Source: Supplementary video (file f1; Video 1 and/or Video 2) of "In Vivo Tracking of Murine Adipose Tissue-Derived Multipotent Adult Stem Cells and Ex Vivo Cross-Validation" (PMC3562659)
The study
The authors inject stem cells grown from mouse fat into the left tibialis anterior (shin) muscle of healthy mice and test optical and tissue-based methods for following where they are afterwards.

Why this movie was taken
It is the live microscopy part. Donor cells from eGFP mice were labelled with DiD, a far-red membrane dye; 3 million were injected. At 48 h, a Cellvizio Lab fibre-optic confocal probe (680 nm excitation) was inserted through a small skin incision in the thigh region of the anaesthetised mouse. Both the injected and the opposite leg were filmed; which leg is on screen is not labelled in the frames seen. Red is presumably DiD fluorescence; eGFP is not imaged with this laser. The white outline appears to be the edge of the probe's field. One panel; printed clock from 0 to about 61 s; scale bar 50 µm.

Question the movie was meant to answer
Is labelled-cell fluorescence visible in the muscle 48 h after injection, and if so, how much and how is it arranged?

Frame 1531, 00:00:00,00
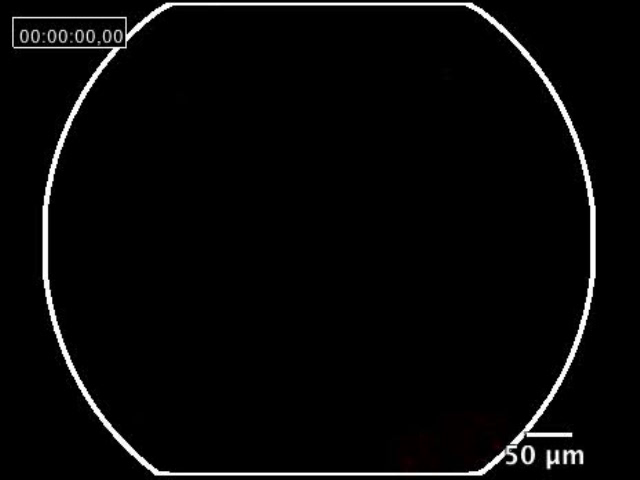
The system is adult mouse leg muscle on the uninjected side: the card just before this clip names it the contralateral leg at 48 h, so no cells were placed here. Healthy muscle is packed with long multinucleated fibres, wrapped in connective tissue and threaded with capillaries. In other work, stem cells injected into muscle mostly stayed at the injection site [dogs, PMC8278733], and transplanted myoblasts died in large numbers within hours to days [PMC3462747]. DiD is a lipophilic dye in donor membranes; it is diluted by division and can pass to other cells, as seen in co-culture [PMC4175751]. It reports where donor membrane has ended up, without proving that the cell holding it is alive or is the original donor. This leg is therefore the comparison: does anything DiD-like appear away from the graft?

At the start, the tissue under the probe, roughly 600 µm across, holds almost nothing detectable, whereas much of the injected-leg clip that precedes it is filled with crowded cell-sized fluorescence. Only a very faint, patchy glow lies at one margin, too weak to resolve as cells; it could be out-of-focus label, background or material on the probe. The darkness is what unlabelled host muscle should give, though one spot cannot speak for the whole leg.

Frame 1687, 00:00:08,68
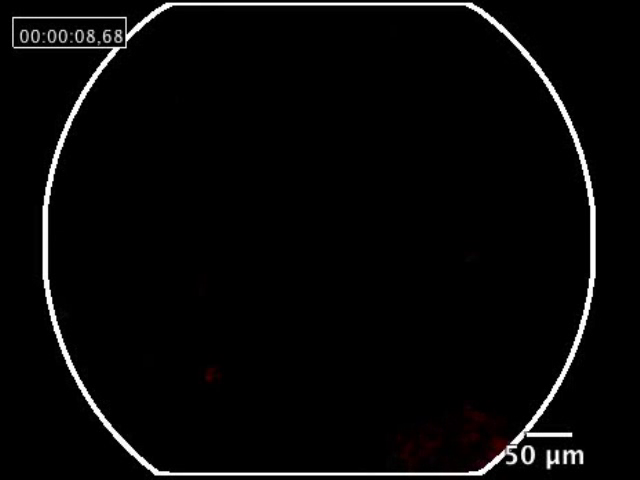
DiD-like material becomes detectable in this uninjected leg, still sparse and dim. An isolated spot with a visible width of about 12–15 µm, far from the marginal patch, is roughly the size of one rounded cell. A strayed donor cell, a macrophage loaded with donor membrane, a scrap carried over on the probe or an autofluorescent body would look much the same. It shows only at the end of the interval; earlier, near 0.7 and 1.1 s, a dimmer speck appeared at places about 90 µm apart and was gone. No cell crawls that far or gains dye in a second or two, so the probe or muscle has probably shifted, bringing material into the thin optical section; cells loose in fluid under the tip are also possible.

The marginal patch, about 100–120 µm wide, keeps its place and roughly doubles in brightness within about a quarter of a second, in the same step in which the spot appears. Such a jump fits a change in how the tip touches the tissue better than cells gaining label. A patch fixed in the field while specks change could be residue on the probe or uneven background.

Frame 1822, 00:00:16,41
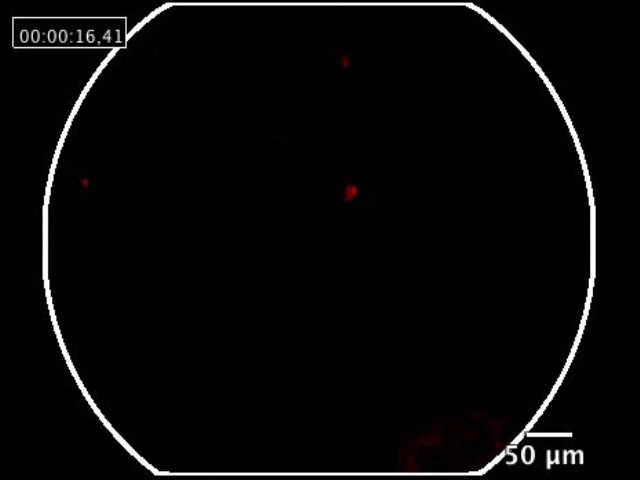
Scattered DiD-like particles now pass under the probe, few and well separated, with no packed mass of cells, as expected of muscle that received no graft. The brightest is about 15–20 µm, consistent with one rounded cell, a macrophage that has engulfed donor membrane, or a clump of debris; whether it came from the other leg or was carried here on the probe is open. At its sharpest it splits into two or three bright points, as expected if dye has been internalised into vesicles, though clustered fragments would look similar.

From about 14.7 s this particle and a dimmer companion can be followed together. In the last second or so both shift about 150 µm the same way, their spacing staying within roughly 130–150 µm. Crawling cells typically cover around a micrometre per minute or less, so this is passive transport, and the kept spacing favours material held in or on tissue that slides under the tip. Earlier spots appear and vanish too erratically to decide whether some are loose in fluid.

The marginal patch holds its place through all this and stays about twice as bright as at the start, despite a slight decline. It belongs with the probe or its contact with the tissue, not with the moving muscle.

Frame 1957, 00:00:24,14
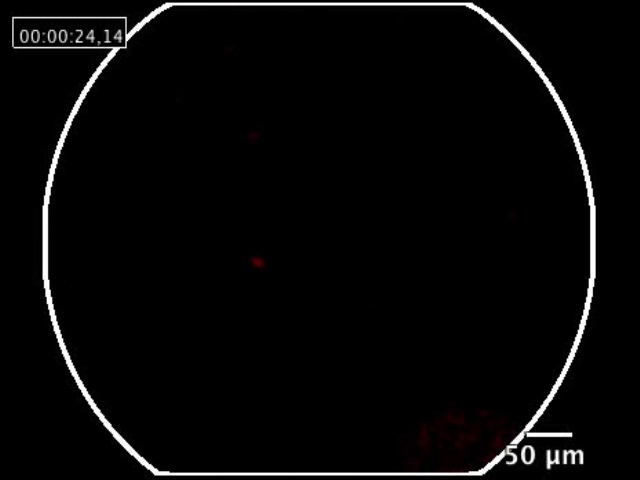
The probe is probably sweeping back and forth over sparse DiD-like material held in the tissue, rather than watching cells travel. A bright particle and its dimmer companion, about 140 µm apart, leave view after the first couple of seconds. What looks like the same pair is back near the end, with almost identical spacing and orientation, and shifts about 150–180 µm together in roughly a second. Particles loose in fluid would be expected to drift apart, so this favours bodies lodged in muscle or connective tissue, or stuck to its surface, where a probe could also have left them. A third particle does not keep its position relative to the pair, so local stretching, a different particle or some loose material remains possible.

The brighter particle briefly resolves into several points, then looks compact. Dye in vesicles or clustered fragments could explain this; viability and donor identity remain open in a leg that received no cells. The marginal patch again stays put while the pair moves, and its grain changes only around 20–21 s, strengthening the case that it is residue or background on the probe side.

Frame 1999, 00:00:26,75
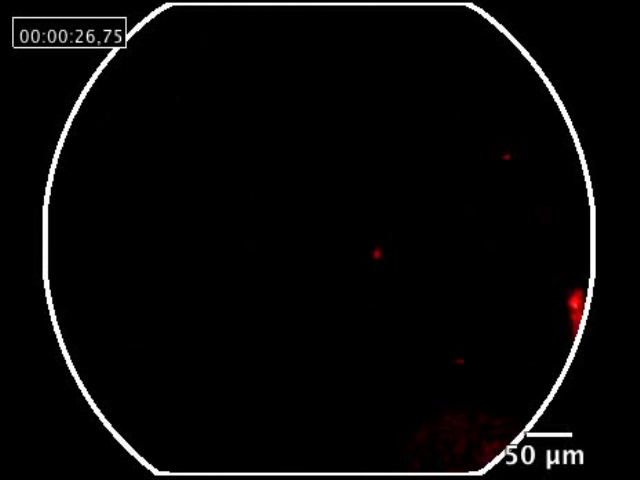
The uninjected muscle now shows two DiD-like bodies larger than one rounded cell, a few seconds apart, so the sparse material includes clumps. The first, near 24.7–25 s, is granular, about 45–50 µm long and 20 µm wide, slides some 70 µm in a quarter of a second and leaves. Its outline keeps that size in two successive views, so motion alone is unlikely to have made it, although it may exaggerate it. It could be the brighter of the former pair, but nothing secures the match.

The field is then nearly empty before a second mass appears within about half a second, brighter, about 50 µm long and up to 20 µm wide in its visible part, and cut off by the field edge. Three specks of roughly 7–10 µm come with it. Clustered cells, loaded macrophages or a clump of dead-cell debris would fit; with no needle track in this leg, a scrap of labelled tissue carried over on the probe, or an autofluorescent fragment such as hair or skin, fits too. In chow-fed mice, skin fluoresces under 670 nm light [PMC10075996], and the probe entered through a skin cut.

The marginal patch stays fixed throughout, as expected of residue or background.

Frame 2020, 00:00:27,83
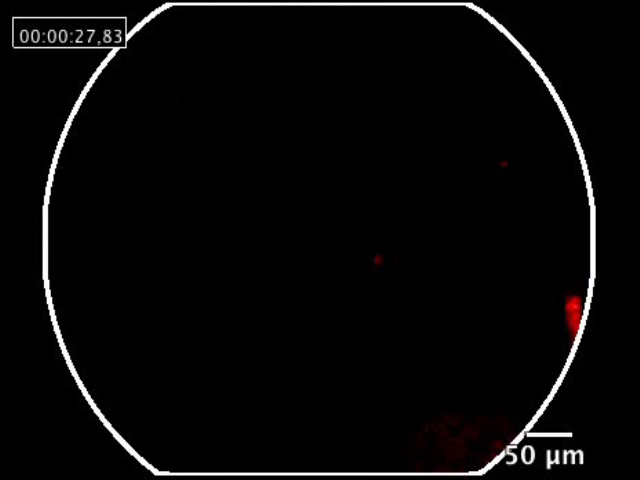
The DiD-like material now looks held in, or stuck to, tissue that flexes and springs back beneath a nearly stationary probe. The mass and two specks shift a little one way over the first half-second or so, then return slightly past their starting places, most quickly in the last quarter-second. The central speck swings about 20 µm but the other speck and the mass only about 10 µm. Soft muscle or connective tissue shearing under the tip would do this, and the near-recovery of their spacing argues against loose cells in fluid. Breathing or slight hand movement could drive it; one excursion cannot tell which.

The mass persists for the whole second and moves, unlike the fixed marginal patch, so it is unlikely to be fixed residue on the probe, although material shed onto the tissue is not excluded. It stays cut off by the field edge, so its full size is unknown; a few clustered cells, dye-loaded macrophages or debris would fit. The third speck disappears early while the central one dims and recovers, probably small changes in depth rather than dye loss.

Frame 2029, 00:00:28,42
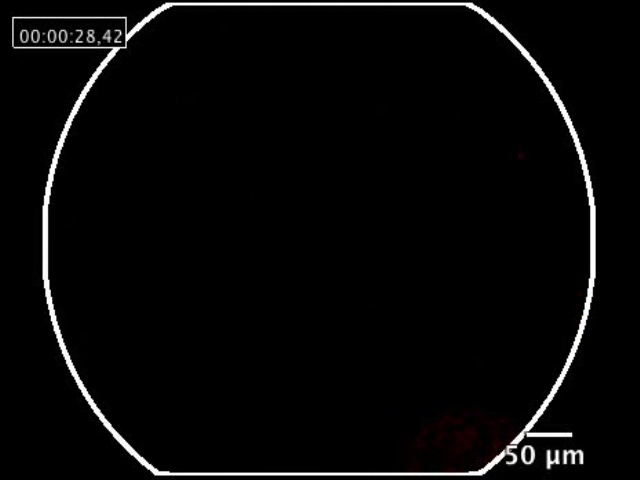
The probe has probably slipped sideways and slightly in depth, so the DiD-like material has left view rather than disappeared from the tissue. The mass and both specks barely move for the first third of a second, then within the next quarter-second the mass and the central speck vanish. The remaining speck, if it is the same one, has dimmed and shifted about 20 µm toward the side where the mass lay. A shift that size could carry most of the already cut-off mass out of the field, and a barely visible trace remains at that edge. It cannot remove the central speck, which should still be well inside, so that one has probably left the thin optical section.

Cell death, clearance or dilution of DiD by division could not act this fast. The marginal patch keeps its place and roughly its brightness, again as expected of residue or uneven background. The near-stationary contact I inferred was therefore brief.

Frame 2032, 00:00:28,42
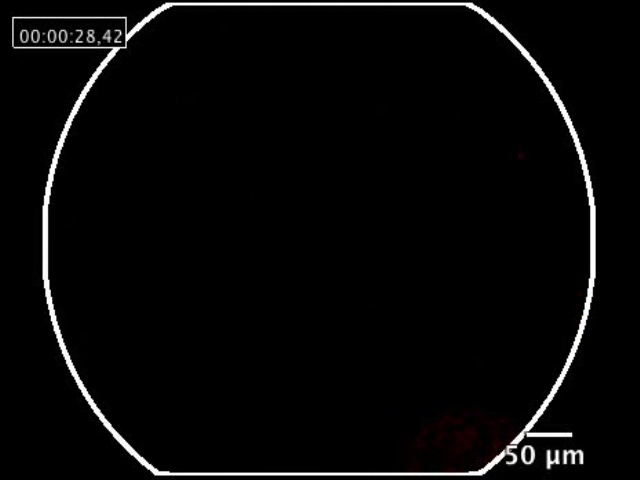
The uninjected muscle and the DiD-like material in it cannot be read any further here, because the printed clock has not advanced: the same image is being held, so no biological time is sampled. The one remaining speck, the barely visible trace at the edge where the mass lay, and the marginal patch are all unchanged. Their stillness is therefore not evidence that the tissue has settled under the probe, that the material is firmly anchored, or that the patch is residue. The working view stands: the mass and central speck most likely slipped out of the field or out of the thin optical section, and whether they are still in the tissue can only be tested if the probe brings them back.

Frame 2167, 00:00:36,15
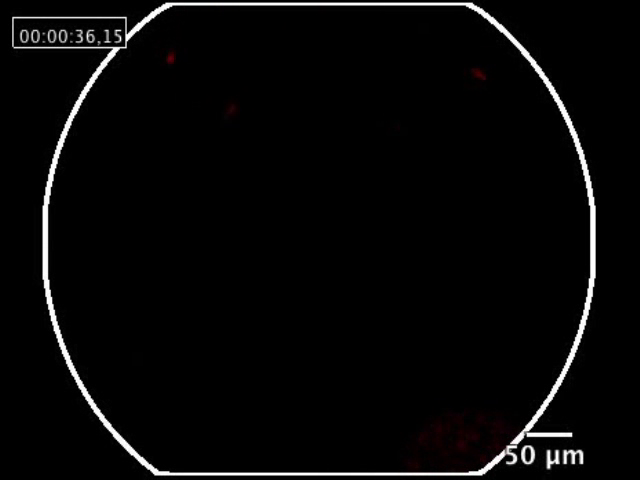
With the clock running again, the uninjected muscle shows sparse DiD-like bodies at more than one site: a lone speck, then up to four well-separated ones, while the larger mass does not return. The lone speck is displaced about 45 µm, brightens, then holds its place within a few micrometres from about 29.3 to 32.1 s before shifting again. A pause of nearly three seconds suggests material held in tissue under a steady probe. From about 32.7 s the set of particles keeps changing, so the probe has probably moved to other muscle; most cannot be matched from one moment to the next until the last half-second, when a few settle and drift together.

Most particles are about 10–16 µm, the size of single rounded cells, loaded macrophages or debris. One resolves into two bright bodies about 11 µm apart: two touching cells, or one cell with dye in separate compartments. A doublet alone is not evidence of division. The fixed marginal patch persists as the particles change, again consistent with residue or background.

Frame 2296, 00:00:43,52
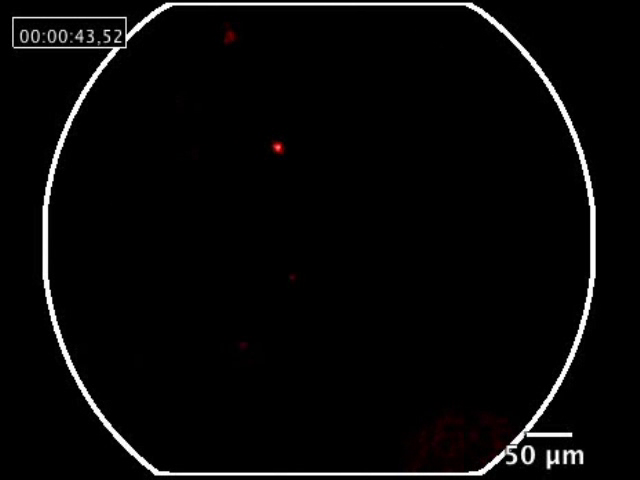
The uninjected muscle again holds isolated DiD-like bodies at separate sites, which the probe samples one after another rather than filming cells that travel. Up to about 38.7 s, two dim particles drift together by roughly 15 µm while staying about 87 µm apart, as material held in tissue would. A third, barely visible at first, sharpens as one nearer the margin fades, probably from tilting contact or a small change in depth.

Near 39.8 s no particle is visible, then a bright particle and a dimmer companion about 130 µm away appear and move only a few micrometres until 43.5 s. Their spacing resembles the pair seen near 24 s, but spacing alone cannot identify them. The brighter one changes from an elongated body about 18 µm long to a compact, brighter one of 12–15 µm, while two small specks become clearer. Refocusing explains this better than cell rounding or dye gain. The marginal patch persists even when all particles vanish, further favouring residue or background.

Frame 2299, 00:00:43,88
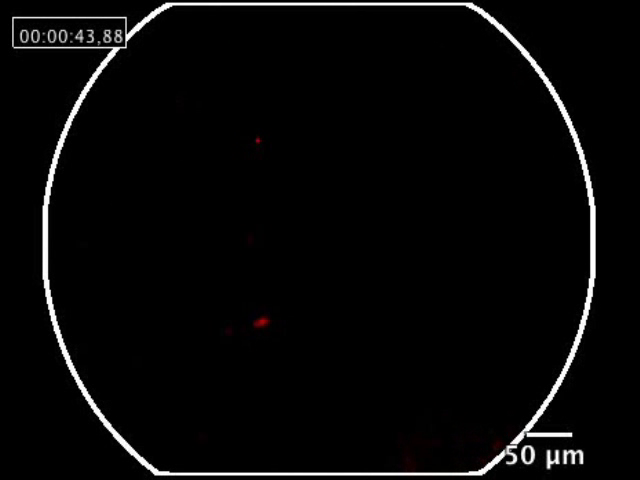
The tissue and its DiD-like bodies are rearranged under the probe within about a third of a second, so this is again passive movement of tissue or probe, and the near-steady contact of the previous seconds has ended. The compact bright particle and its companion near the margin are no longer where they were. An elongated body, about 18 µm long and 10 µm wide, now lies deeper in the field, with a 6–7 µm speck roughly 200 µm away and two fainter ones.

The small speck could be the former bright particle shifted about 25 µm and leaving focus. Alternatively, the elongated body could be that particle carried nearly 200 µm. No single shift keeps the old spacings, so I cannot match them. The elongation could reflect a cell squeezed between fibres, two touching bodies or stretching by motion during the scan; it does not show spreading.

The marginal patch falls to about a third of its brightness and its grain changes in this same step, while its location persists. A smear on the tip that is disturbed as the probe jumps, or altered optical contact, would do this; tissue label would have moved away with the particles.

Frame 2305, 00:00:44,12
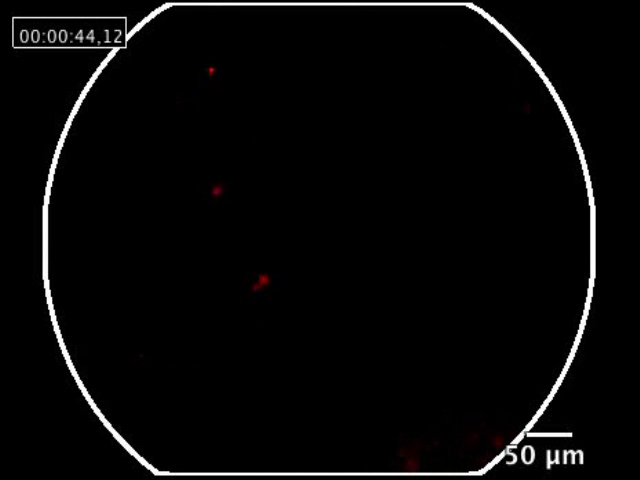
The tissue holding the DiD-like bodies probably stretches or shears under the probe, with particles kept in the same order rather than scattering. Taken in sequence, the small speck, the faint one and the elongated body move roughly 90, 65 and 45 µm in about a quarter of a second, and both gaps widen by about 20%. Such a graded shift fits material held by soft tissue being dragged, though movement during the scan could distort spacing similarly, and a mistaken match is possible.

The middle particle brightens, probably by entering the optical section. The elongated body, if the same one, now resolves into two unequal parts about 12 µm apart. This favours touching cells or separate dye compartments over one stretched image; fragments remain possible, and it is not evidence of division.

The marginal patch brightens slightly with its main granules in place while the tissue slides past, so it still belongs to the probe side rather than to the muscle.

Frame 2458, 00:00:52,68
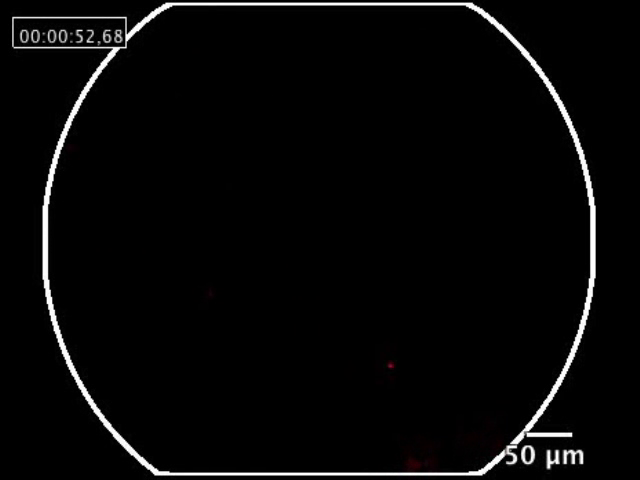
The tissue first holds its DiD-like bodies nearly still, then is squeezed and stretched under the moving probe, and finally gives way to a region with very little fluorescence. Until about 46.4 s the two-part body drifts only about 10 µm. Its halves, still about 10 µm apart, become more equal in brightness, so a real doublet (two touching cells, or dye in separate compartments) is likelier than scan smear.

At 46.7 s a similar body lies about 160 µm away, with a neighbour now about 57 rather than 108 µm off. That gap then opens step by step to about 135 µm by 47.6 s, when three particles again lie in the former order, the outer gap almost unchanged. Tissue compressed and then stretched would do this, although identities are inferred. By 48.2 s two of them have been carried about 165–185 µm toward the margin, and then they are gone. Only faint specks follow, with a dim, elongated body near 51 s and a 6–7 µm speck at the end. Such rapid loss is displacement or defocus, not clearance of donor cells.

The marginal patch nearly fades in that same step at 48.2 s and recovers only after about 51.5 s, its main granule in place. Weaker contact of the tip would explain this, and could also hide some of the particles.

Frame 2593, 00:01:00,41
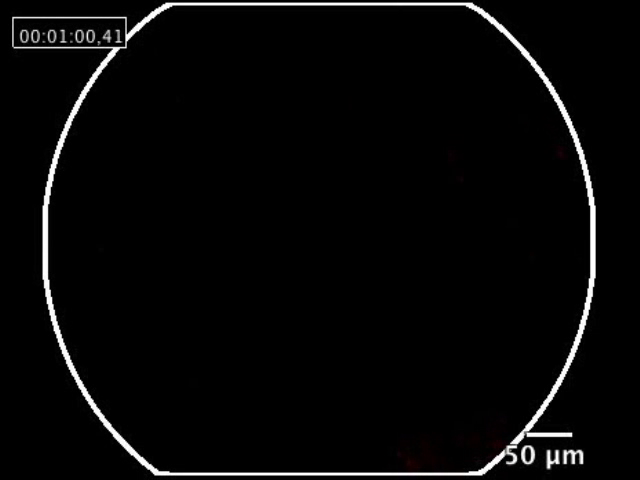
The DiD-like material in this uninjected muscle is patchy: small groups of particles alternate with nearly empty tissue, which revises my earlier emphasis on isolated sites. Four particles lie loosely together at about 54 s, neighbours roughly 40–65 µm apart. Two of them can be followed to 55.5 s, carried together about 190–215 µm while staying 43–50 µm apart, so the three seen near 55.3 s belong to largely the same group, held by sliding tissue or stuck to it. The group then leaves at the margin.

After an almost dark field a single very bright, compact body appears from about 57.2 to 58.4 s, dimming and returning as focus changes. Near 59 s a soft body about 22 µm wide lies beside a bright one, and a moment later five particles form a tighter group about 80 µm long. Whether this is the earlier group revisited cannot be told. Strayed cells held along a vessel or connective-tissue plane could give such groupings, as could a labelled scrap smeared by the probe; the fibres are unlabelled, so both are guesses.

By the end only faint specks remain, and such rapid loss again fits probe movement or defocus. A few cell-sized bodies are thus present away from the injected muscle; their donor identity and survival stay unproven.

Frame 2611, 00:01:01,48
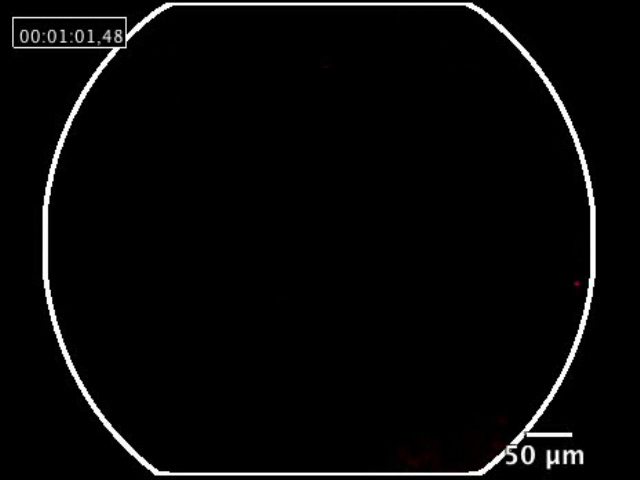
The uninjected muscle shows only a few isolated DiD-like particles at this point, and they change too fast for migration, clearance or dye dilution to explain. By 60.7 s two lie about 70 µm apart: one of 10–13 µm, and a softer, dimmer one of about 16 µm that is probably out of focus. Both are gone by 61.0 s, when one particle shows at a different margin, more than 200 µm away. A faint speck then moves about 20 µm in a quarter of a second and sharpens to 6–7 µm, probably by entering focus. That is small for a rounded donor cell, so a fragment, a dye-loaded vesicle or a grazed cell fits better.

The marginal patch stays put, as it has while tissue crossed the field in every direction, so it most likely sits on the probe side. That matters for the rest: if the tip carries fluorescent residue, some loose particles could also have arrived on it. Bright discrete bodies in a leg that received no cells may be strayed donor cells, donor membrane in host phagocytes, carry-over or autofluorescent material, and nothing here separates these. They cannot be counted, because sites may have been revisited.

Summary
This is the uninjected, contralateral leg at 48 h, as the card before the clip states. In other work, stem cells injected into muscle mostly stayed at the injection site [PMC8278733], so little label is expected here. DiD follows donor membrane and can pass between cells [PMC4175751], so it does not show which cells live. At 0 s the tissue shows only a faint marginal patch. Apart from specks near 1 s, sparse DiD-like particles appear from about 8.7 s, typically about 10 µm across at half their peak brightness. Two larger bodies, 45–50 µm long, pass at 24.7–25 s and 26.75 s; the second flexes with the tissue, then vanishes by 28.42 s, probably by slipping out of view or focus. Separate particles follow, with apparent shear at 43.9–44.1 s, squeezing and stretching at 46.7–47.6 s, one loose group carried along at 54–55.5 s, a tighter group near 59 s and isolated specks at 61.48 s. Every displacement is too fast for crawling, and every loss too fast for clearance, so the minute samples different places and depths; it does not record cell behaviour. The marginal patch stays fixed and changes in steps, mostly as tissue or probe jumps, so it most likely sits on the probe side.

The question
For this leg the answer is: very little. Bodies resembling labelled cells are visible, but usually only one or two at a time, at most about five, separated by nearly empty tissue. In the injected-leg clip of the same file, cell-sized fluorescence fills more than half of the field in a typical image, against about 0.01% here, if both were displayed alike; even there some fields are almost dark. The contrast supports abundant label persisting in the injected leg at 48 h and near absence on the opposite side. The best evidence here is the dark field at 0 s and 28.42 s, against the mass at 26.75 s, the particles at 44.12 s and the groups at 54–59 s. No count of labelled cells follows, because sites may be revisited and sampled depth is thin. Survival and donor identity are not tested.

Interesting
First, discrete cell-sized bodies occur in a leg that received no cells. They could be strayed donor cells, phagocytes carrying donor membrane, carry-over on the probe, or autofluorescent material such as skin or hair. Confidence in their presence is high, in any cause low. Imaging this leg first with a clean probe, an uninjected mouse, and sections stained for eGFP, DiD and F4/80 would separate these.

Second, two-part bodies with centres about 10–12 µm apart recur, for example at 44.12 s. The two-part form is moderately secure; its meaning is not. Touching cells, dye in separate compartments or paired fragments all fit. A nuclear stain with membrane imaging would distinguish them, and EdU or Ki67 would test for division.

Third, neighbouring particles move together, at 44 s by graded amounts and at 54–55.5 s with spacing kept near 45 µm over about 200 µm. They are probably held in tissue or stuck to its surface rather than loose in fluid. Confidence is moderate, because fibres are unseen. Rinsing the site before imaging, and laminin staining or second-harmonic imaging of collagen and muscle, would tell embedded from surface material.

